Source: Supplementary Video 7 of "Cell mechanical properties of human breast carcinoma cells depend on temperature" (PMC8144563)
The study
The authors use magnetic tweezers to pull on fibronectin-coated 4.5 µm superparamagnetic beads bound to the surface of cultured human breast cancer cells (MDA-MB-231 and MCF-7), at set temperatures from 25 to 45 °C and with or without cytoskeletal drugs, to measure cell mechanical properties.

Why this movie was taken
It shows one representative MDA-MB-231 cell at 45 °C, measured at the end of an experiment (measurements lasted no longer than 40 min); no drug is mentioned for it. Single-panel greyscale transmitted-light view, 40-fold magnification, no fluorescent marker. The sharp conical tip of the tweezer enters from the bottom; a bead is coupled to the cell. The protocol is a constant 1 nN force for 2 s, then force off and 2 s more recording. The movie has 37 frames; frame interval and the exact part of the protocol covered are not stated, and no clock is printed. Scale bar 10 µm.

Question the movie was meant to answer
How do the bead and the cell behave when force is applied, and what does the cell look like late in a session at this temperature?

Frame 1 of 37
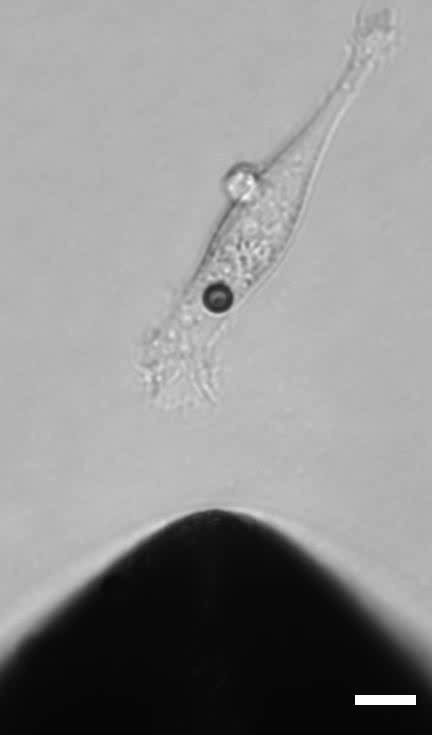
This MDA-MB-231 cell, a mesenchymal-like breast cancer cell, is still spread and polarised late in a session at 45 °C. It spans about 70 µm, with a granular, organelle-rich body, a thin process ending in a small foot, and a broad, ruffled sheet facing the magnetic tip. That sheet looks like an actin-supported lamella, though one frame cannot show whether it is advancing. The cell has neither rounded up nor detached, so its adhesions still hold despite the heat. A round, refractile body about 6 µm across sits on its flank; it may be a membrane bleb, possibly a sign of heat stress, or attached debris.

The fibronectin-coated bead sits where the granular body meets the lamella, about 35 µm from the tip. Fibronectin is known to bind integrins, which connect through adaptors such as talin and vinculin to the actin cortex. A 1 nN pull therefore loads the bead's adhesion and the underlying cytoskeleton together. Elastic parts should give quickly and recoil after release, while viscous flow and bond or crosslink turnover should produce creep and incomplete recovery. Heat may alter that balance by speeding turnover or damaging proteins. The cell outline shows no obvious distortion around the bead, but a single frame cannot establish whether force is already on.

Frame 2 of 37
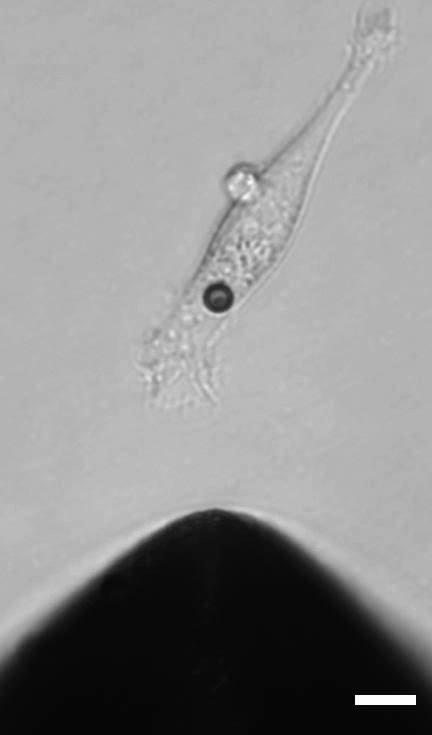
The cell and its bead are mechanically steady over this interval. The fibronectin-coated bead keeps its place at the junction of granular body and lamella. Any shift is below about 0.1 µm and not toward the tip, so it cannot be separated from frame-to-frame jitter. The cytoplasmic granules beside the bead, the lamellar ruffles and the round body on the flank also hold their positions, so neither the cortex nor the whole cell is being visibly dragged.

Either the force is not yet on, or it is on and the adhesion and cortex are resisting it with too little creep to see in one frame step. I favour the first, because a newly applied 1 nN pull usually gives a quick elastic jump in such cells, but these frames cannot decide it. The lamella's stillness does not show that actin turnover has stopped at 45 °C, because the interval is unstated and probably short.

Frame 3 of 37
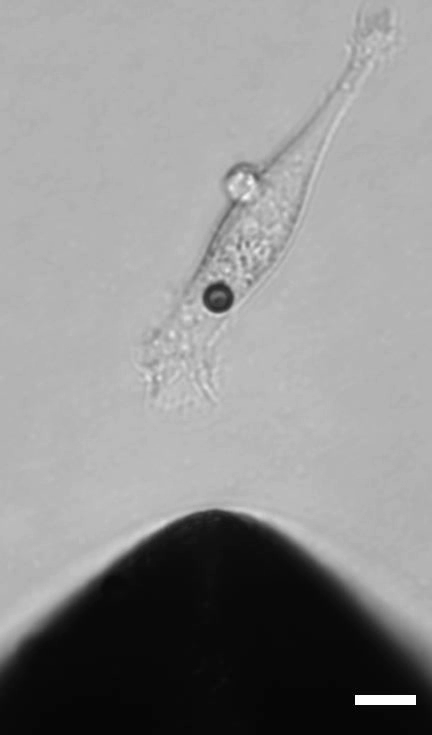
The cell and its bead did not visibly change over this interval. The fibronectin-coated bead stays in register with the neighbouring granules and cell margin, and the lamella's ruffles and front edge hold their places, so neither local stretching of the cortex nor sliding of the whole cell can be detected.

A third steady frame makes ongoing rapid creep under load less likely, since viscous flow and bond turnover should add up in one direction, toward the tip. It fits a cell still at rest before the pull, when bead, integrins and cortex carry no magnetic load. A loaded bead that has already reached a near plateau remains possible without a known frame interval. This stillness therefore gives a baseline for judging later displacement, but says nothing yet about how stiff the cell is at 45 °C.

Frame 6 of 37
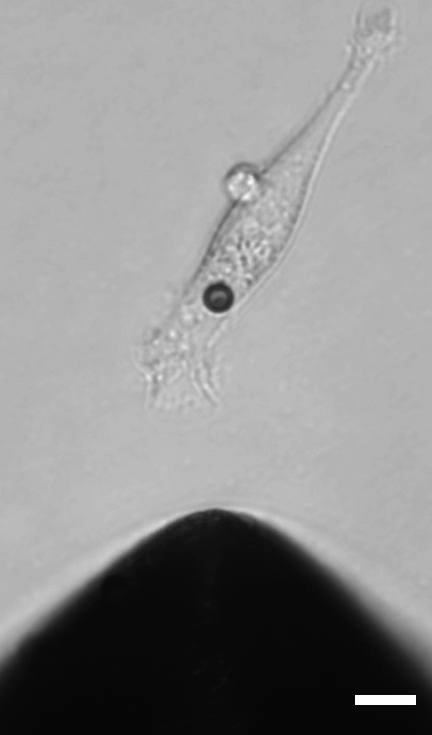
The cell and its bead remain mechanically steady through three more frames. The fibronectin-coated bead keeps its place against the nearby granules and the cell margin, with no drift toward the tip building up. The lamella's ruffles and front edge, the thin process and the round body on the flank also hold their positions, so neither the bead's attachment nor the cell's adhesions to the substrate are visibly yielding.

Six steady frames strengthen the reading that the cell is probably still in its unloaded baseline, because creep too small to see in one step should have begun to add up. A very stiff attachment under load still cannot be excluded. The round body has neither grown nor retracted, as an active bleb often does within tens of seconds. If these frames span only a second or so, however, that stillness cannot separate a bleb from attached debris.

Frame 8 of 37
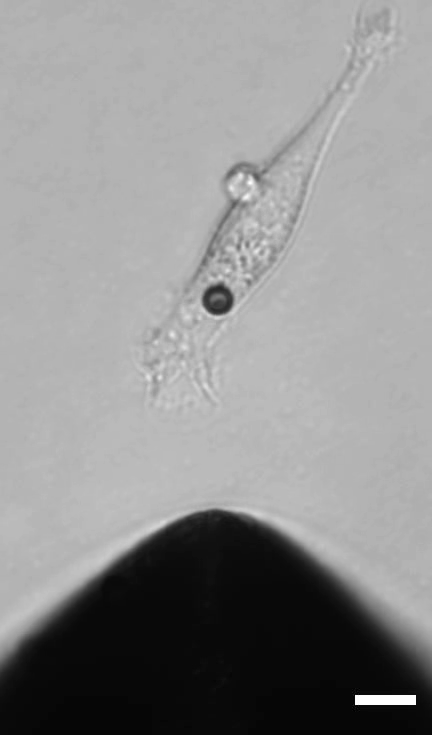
The cell has probably just taken up the magnetic load, and its surface is starting to yield locally. After holding still through frame 7, the fibronectin-coated bead shifts about 0.3 µm toward the tip by frame 8, while the lamella's ruffles, the cell margins and the round flank body stay in place. A small dark feature on the bead's rear edge travels with it, but most granules farther back barely move. The cell as a whole is therefore not sliding, and its substrate adhesions hold.

The abrupt, tip-directed step supports the earlier reading that the preceding frames were an unloaded baseline. It probably reflects quick elastic stretching of the bead's integrin linkage and the cortex beneath it. Some rolling of the bead or slippage of its bonds could contribute. One step cannot separate elastic give from early creep; continued movement at a slowing rate would point to viscoelastic flow.

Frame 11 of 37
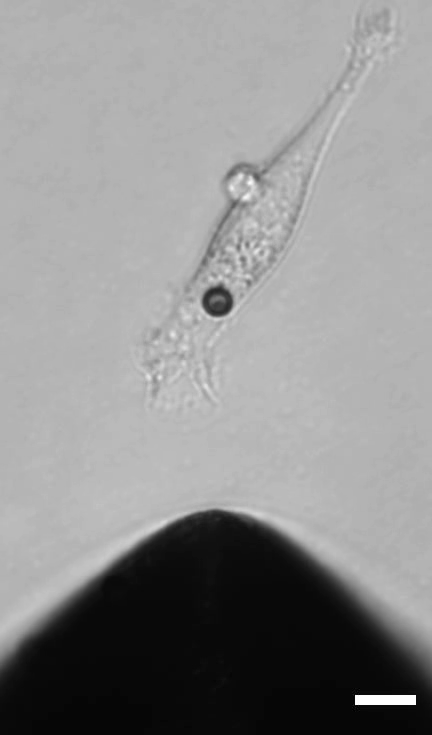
The cell surface under the bead keeps yielding to the pull, but more slowly, as expected when creep follows a quick initial give. The fibronectin-coated bead advances roughly another 0.25 µm toward the tip over three frames, against about 0.3 µm in the single step to frame 8, so it is now some 0.6 µm from its resting place. This slowing supports a viscoelastic response. The elastic stretch was probably taken up first, and actin crosslinks and integrin-linked bonds may now be rearranging under load.

The deformation stays local. The dark feature on the bead's rear edge again travels with it, while the granules behind shift by no more than about 0.1 µm and the gap to them widens. The lamella, margins and flank body are not drawn toward the tip, so the cell remains anchored. The bead has not torn free, since a released bead should rush to the tip, but slight rolling or bond slippage could still contribute. Recoil after release would show how much of this is elastic.

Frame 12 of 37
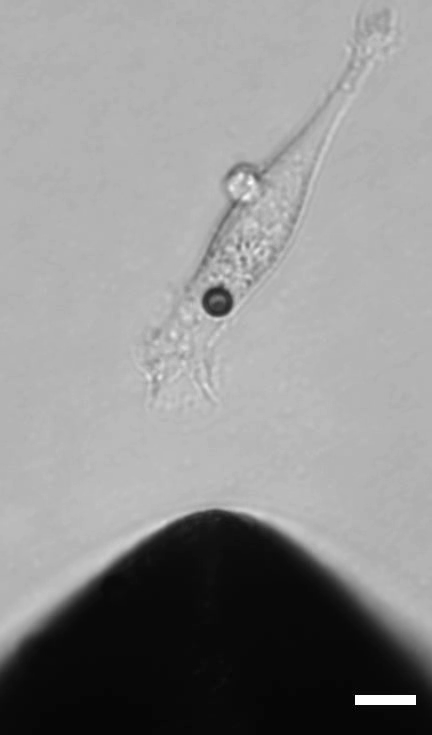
The cell surface under the bead holds its stretched position, with no resolvable further yielding in this single step. Any advance of the fibronectin-coated bead is below about 0.1 µm. Creep at the average of the preceding three frames, roughly 0.08 µm per frame, would be just as hard to see, so the cortex may be nearing a plateau or still flowing slowly.

The bead has not recoiled toward its resting place, which suggests that the pull is probably still on and balanced by tension in the integrin linkage and actin cortex. Without a record of the force, release with little elastic recovery cannot be strictly excluded. The dark feature stays at the bead's rear edge, and the granules, cell margins and lamella keep their places, so neither the bead's attachment nor the cell's substrate adhesions visibly give way.

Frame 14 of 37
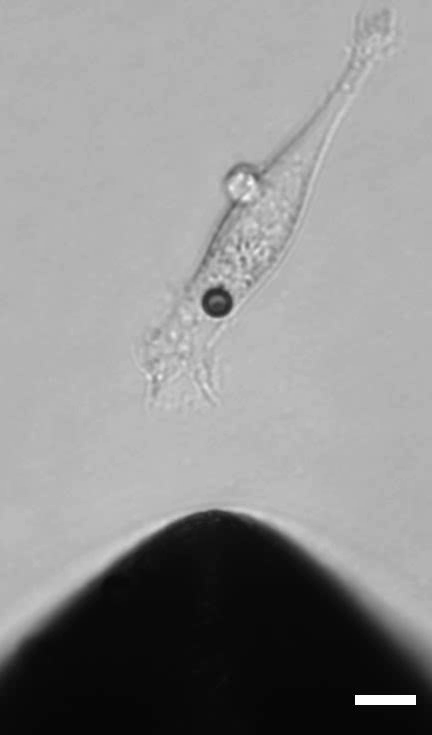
The cell surface under the bead is still creeping slowly, which favours continued flow over the plateau left open at frame 12 and argues against an early release. The fibronectin-coated bead has moved about 0.07 to 0.1 µm farther toward the tip over two frames, bringing the total to roughly 0.7 µm. At about 0.04 µm per frame, it now moves at around half its average rate between frames 8 and 11. Steadily slowing creep without a plateau is also how these cells usually respond to this kind of pull at 37 °C, where it follows a weak power law (PMC7417586).

The dark feature on the bead's rear edge follows, while nearby granules and the cell margin beside it hold their places, so the yielding remains local. Gradual turnover of actin crosslinks or integrin-linked bonds could produce this, but slow rolling or slippage of the bead would look much the same. The lamella is not quite still: many of its small features have by now crept about 0.2 µm away from the tip, toward the cell body. Because that runs against the pull, it is probably the cell's own lamellar movement, such as rearward actin flow, and not drag from the bead.

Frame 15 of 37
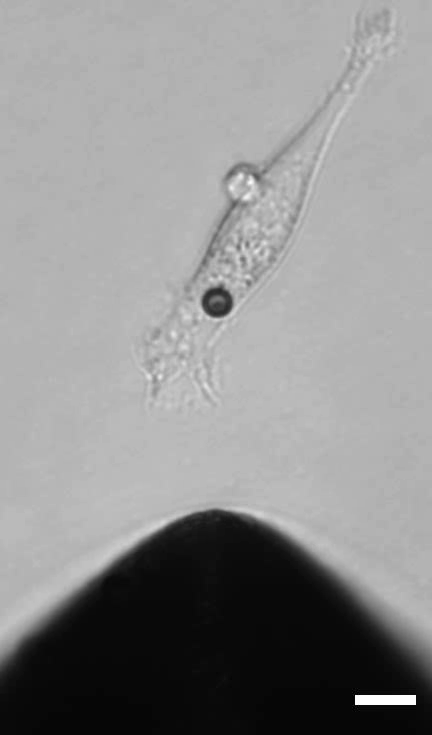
The cell surface under the bead did not clearly change in this step, and it still holds its stretch of roughly 0.7 µm. The fibronectin-coated bead keeps its place against the granules behind it and the nearby cell margin, with the dark feature still at its rear edge. Creep at the recent rate of about 0.04 µm per frame would be too small to resolve here, so this one step cannot tell slow flow from a plateau.

The absence of recoil suggests that the pull is probably still on, balanced by tension in the integrin linkage and actin cortex, and the bead's attachment shows no sudden slip. The lamella's ruffles and front edge do not move toward the tip, so the load on the bead is still not visibly dragging the cell's leading region or breaking its substrate adhesions.

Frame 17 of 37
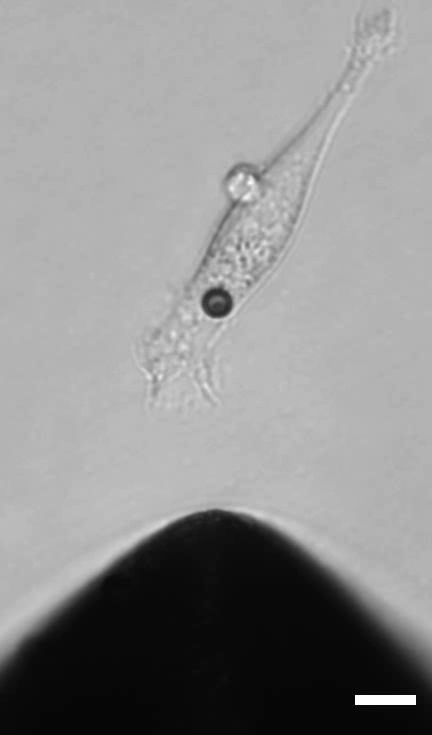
The cell surface under the bead is probably still creeping very slowly, with no sign of release. The fibronectin-coated bead sits only about 0.02 to 0.06 µm closer to the tip than two frames ago, below what can be resolved in one comparison but in the same direction as the earlier shifts, for a total of roughly 0.75 to 0.85 µm. That is compatible with the recent 0.04 µm per frame or a little less, so slow flow and a near plateau both remain possible.

The granules behind the bead and the nearby margin hold their places while the dark feature stays on the bead's rear edge. The bead therefore shows no obvious rolling, and the strain remains local. The cortex and integrin linkage are probably still carrying the load as crosslinks and bonds gradually rearrange, but a small slip of the bead's bonds would look the same.

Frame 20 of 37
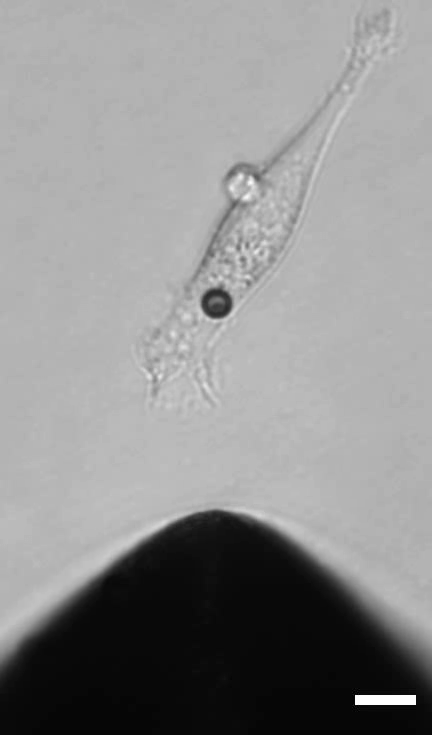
The cell surface under the bead is still yielding to the pull, so it has not reached a plateau. The fibronectin-coated bead has moved about 0.13 µm over three frames, again mainly toward the tip, bringing the total to roughly 0.9 µm. At about 0.04 µm per frame this is only half the rate between frames 8 and 11, but no slower than the creep since frame 12. Creep of this kind fits an actin cortex and integrin linkage in which crosslinks and bonds keep rearranging under load. The slightly larger advance than over the preceding three frames is too close to the measurement scatter to be read as failing attachment.

There is still no recoil, so the force is probably still on. The granules behind the bead, the nearby margin and the flank body keep their places, so strain remains local and substrate adhesions hold. The dark feature keeps its position on the bead's rear edge, which argues against much rolling. The lamella continues to rearrange, with many small features now about 0.3 µm rearward of where they began. At an actively moving leading region this could be actin flow, and it is not in the direction of the pull.

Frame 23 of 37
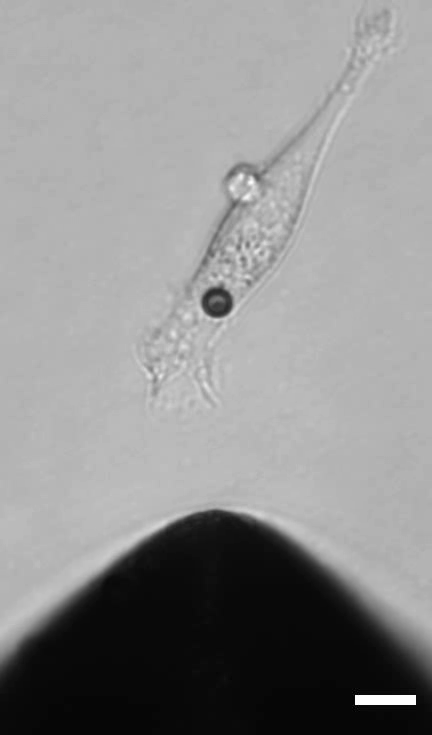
The cell surface under the bead has begun to recoil, which suggests that the pull has just ended. The fibronectin-coated bead holds near 0.9 µm through frame 22, then moves back about 0.15 µm in the single step to frame 23, in its first clear reversal after a series of tip-directed shifts. The granules behind it and the nearby margin keep their places, so this is local recovery around the bead and not movement of the whole cell.

The timing fits: displacement is present for 15 frames, 8 to 22, which would make the 2 s pull about 0.13 s per frame. Elastic energy stored in the actin cortex and integrin linkage probably drives the return. Only about a sixth of the stretch has been recovered in this first step, half the size of the initial give. The rest may return more slowly or may be lasting strain from crosslink rearrangement or bond slippage; later frames should tell. The bead remains attached.

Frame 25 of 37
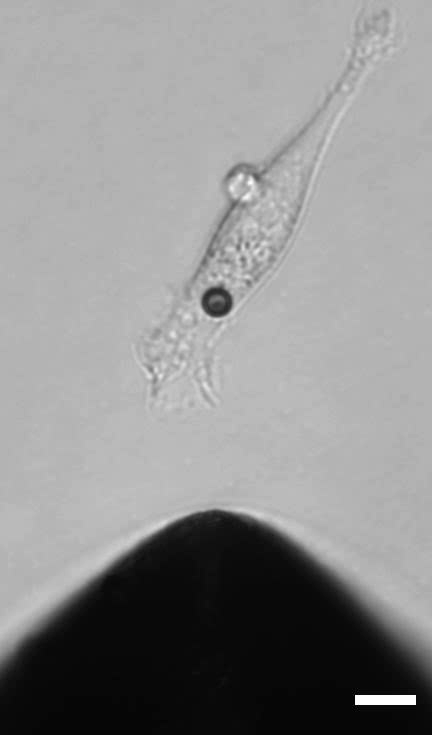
The cell surface under the bead is still recovering, but already more slowly than in the first recoil. The fibronectin-coated bead moves about 0.05 to 0.08 µm farther from the tip over two frames, compared with about 0.15 µm in the single step to frame 23. It does not turn back toward the tip, which supports the reading that the pull has ended.

Roughly 0.65 to 0.75 µm of the 0.9 µm stretch therefore remains. A fast rebound followed by a slower phase would fit a viscoelastic cortex, where viscous drag and crosslinks rearranged during the pull probably hold back the return. Slippage or slight rolling of the bead could leave the same offset, and too little time has passed to call it permanent. The granules behind the bead and the margin keep their places, so the cell's substrate adhesions still hold.

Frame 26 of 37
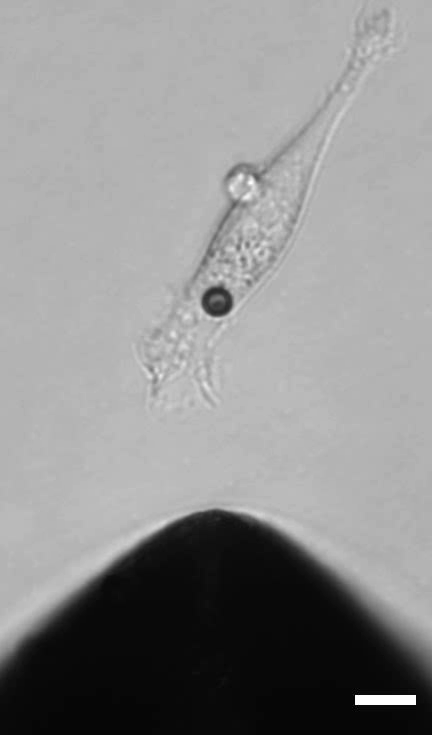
The cell surface under the bead is probably still recovering after release. The fibronectin-coated bead moves about 0.05 to 0.08 µm farther from the tip in this single step, which is near the resolution limit but in the same direction as the earlier recoil. Granules behind it and the nearby margin hold their places, so the bead is moving relative to the cell and the cell itself is not shifting.

Roughly 0.6 to 0.7 µm of the 0.9 µm stretch remains. Tension stored in the actin cortex and integrin linkage is probably still pulling the bead back against viscous drag, so at least part of the offset left at frame 25 was delayed elastic strain and not permanent flow or slip. The bead remains attached, with the dark feature still at its rear edge, although slight rolling cannot be excluded.

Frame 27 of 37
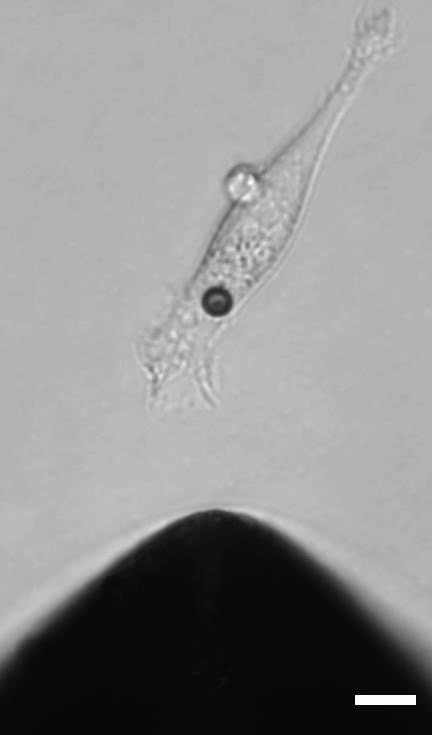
The cell surface under the bead did not visibly change in this step, and about 0.6 µm of the 0.9 µm stretch remains. Any further return of the fibronectin-coated bead is about 0.02 µm, too small to resolve. The granules behind it and the nearby margin also stay in place.

One still step after the last shift does not show an uneven return. The differences between single steps are near the measurement scatter on a smooth, slowing recovery, and need not mean that bonds or crosslinks let go in bursts. The bead has not turned back toward the tip, which still fits an unloaded cortex relaxing against viscous drag. This step cannot show whether the remaining offset is delayed elastic strain or lasting flow and slip. The bead's attachment and the cell's substrate adhesions still hold.

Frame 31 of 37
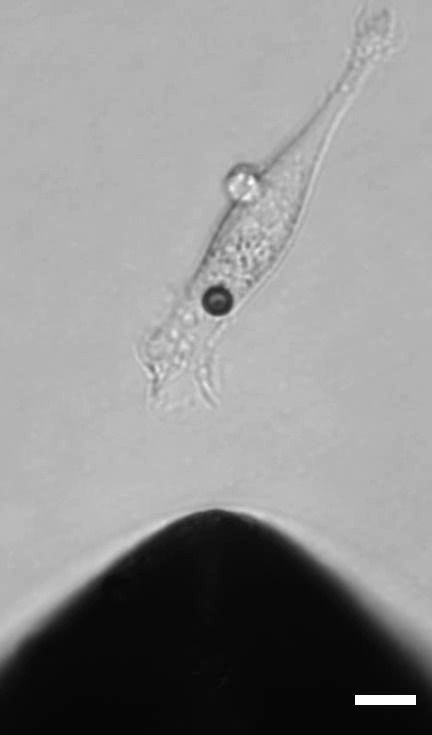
The cell surface under the bead is still recovering, slowly. The fibronectin-coated bead has moved about 0.15 µm farther from the tip over four frames relative to the cell body, leaving roughly 0.45 to 0.5 µm, about half of the 0.9 µm stretch. The shift is spread over the interval in one direction, as slow relaxation should be. At about 0.035 µm per frame it is much slower than the first rebound, as expected if stored tension in the actin cortex and integrin linkage is relaxing against viscous drag.

This favours delayed elastic strain for part of the offset left at frame 27; the remainder may still include crosslink rearrangement, bond slippage or slight rolling. The bead remains attached, and the cell body and most of its granules keep their arrangement. The lamella does not: its internal features and ruffles are by now clearly rearranged from the start, many having moved rearward by about 0.4 µm, although the region has neither collapsed nor detached. This is probably the leading region's own actin or membrane activity, since it does not reverse with the bead.

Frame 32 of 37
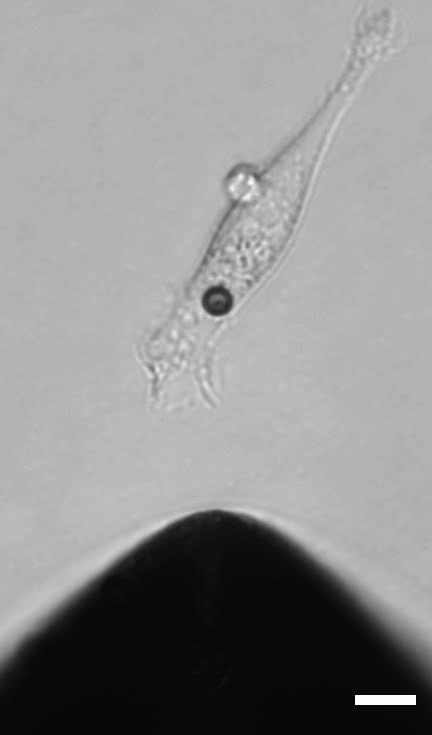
The cell surface under the bead did not visibly change in this step, and roughly 0.45 µm of the 0.9 µm stretch remains. The fibronectin-coated bead keeps its place against the nearby margin and granules, with the dark feature still at its rear edge. Recovery at the recent rate of about 0.035 µm per frame would be too small to see here, so the actin cortex and integrin linkage may still be relaxing slowly or may have settled at a lasting offset from crosslink rearrangement or bond slippage.

The bead does not clearly move back toward the tip, which still fits an unloaded cell. The slow lamellar rearrangement is also too small to see in one step. The front edge itself is too faint here to tell whether the cell is protruding or retracting after the pull.

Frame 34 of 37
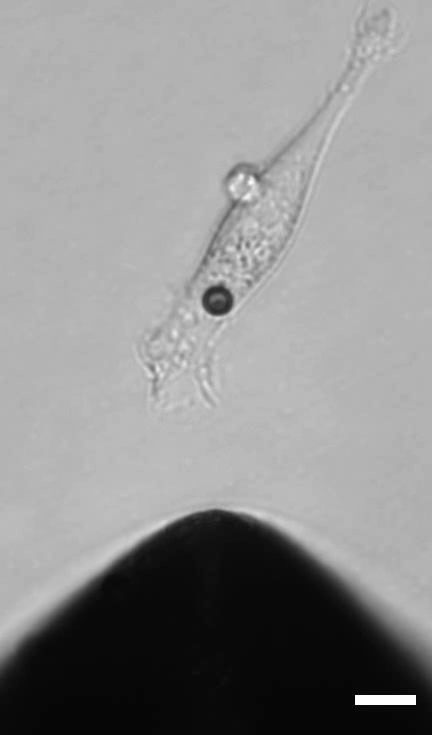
The cell surface under the bead shows no clear recovery over these two frames, so roughly 0.4 to 0.45 µm of the 0.9 µm stretch remains. The fibronectin-coated bead appears about 0.05 µm farther from the tip, but shifts of this size come and go between neighbouring frames, so this cannot be separated from frame jitter.

Had recovery continued at about 0.035 µm per frame since frame 31, it should now be detectable. The return has therefore probably slowed further, as expected when the tension left in the actin cortex and integrin linkage is nearly spent. The remaining offset looks somewhat more like crosslink rearrangement, bond slippage or slight rolling of the bead, but very slow elastic return is not excluded. The bead stays attached, and the flank body holds its shape. The lamella is still slowly rearranging but stays spread, so the pull has left no visible detachment.

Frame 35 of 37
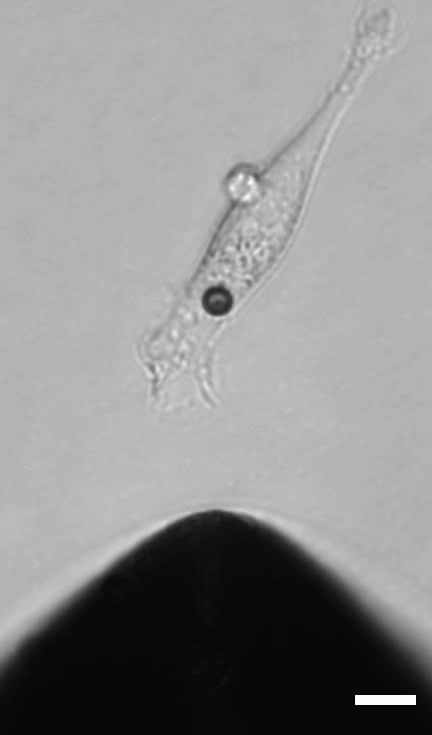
The cell surface under the bead did not visibly change in this step, and roughly 0.45 µm of the 0.9 µm stretch remains. The fibronectin-coated bead keeps its place against the nearby margin and granules, with the dark feature still at its rear edge.

This adds one more still frame to the stalled return seen since frame 31, so the tension left in the actin cortex and integrin linkage is probably too small to move the bead detectably against viscous drag. A lasting offset from crosslink rearrangement, bond slippage or slight rolling becomes a little more likely, although elastic return slower than about 0.02 µm per frame would still escape notice. The lamella stays spread in this step, so the cell shows no abrupt retraction or loss of adhesion after the pull.

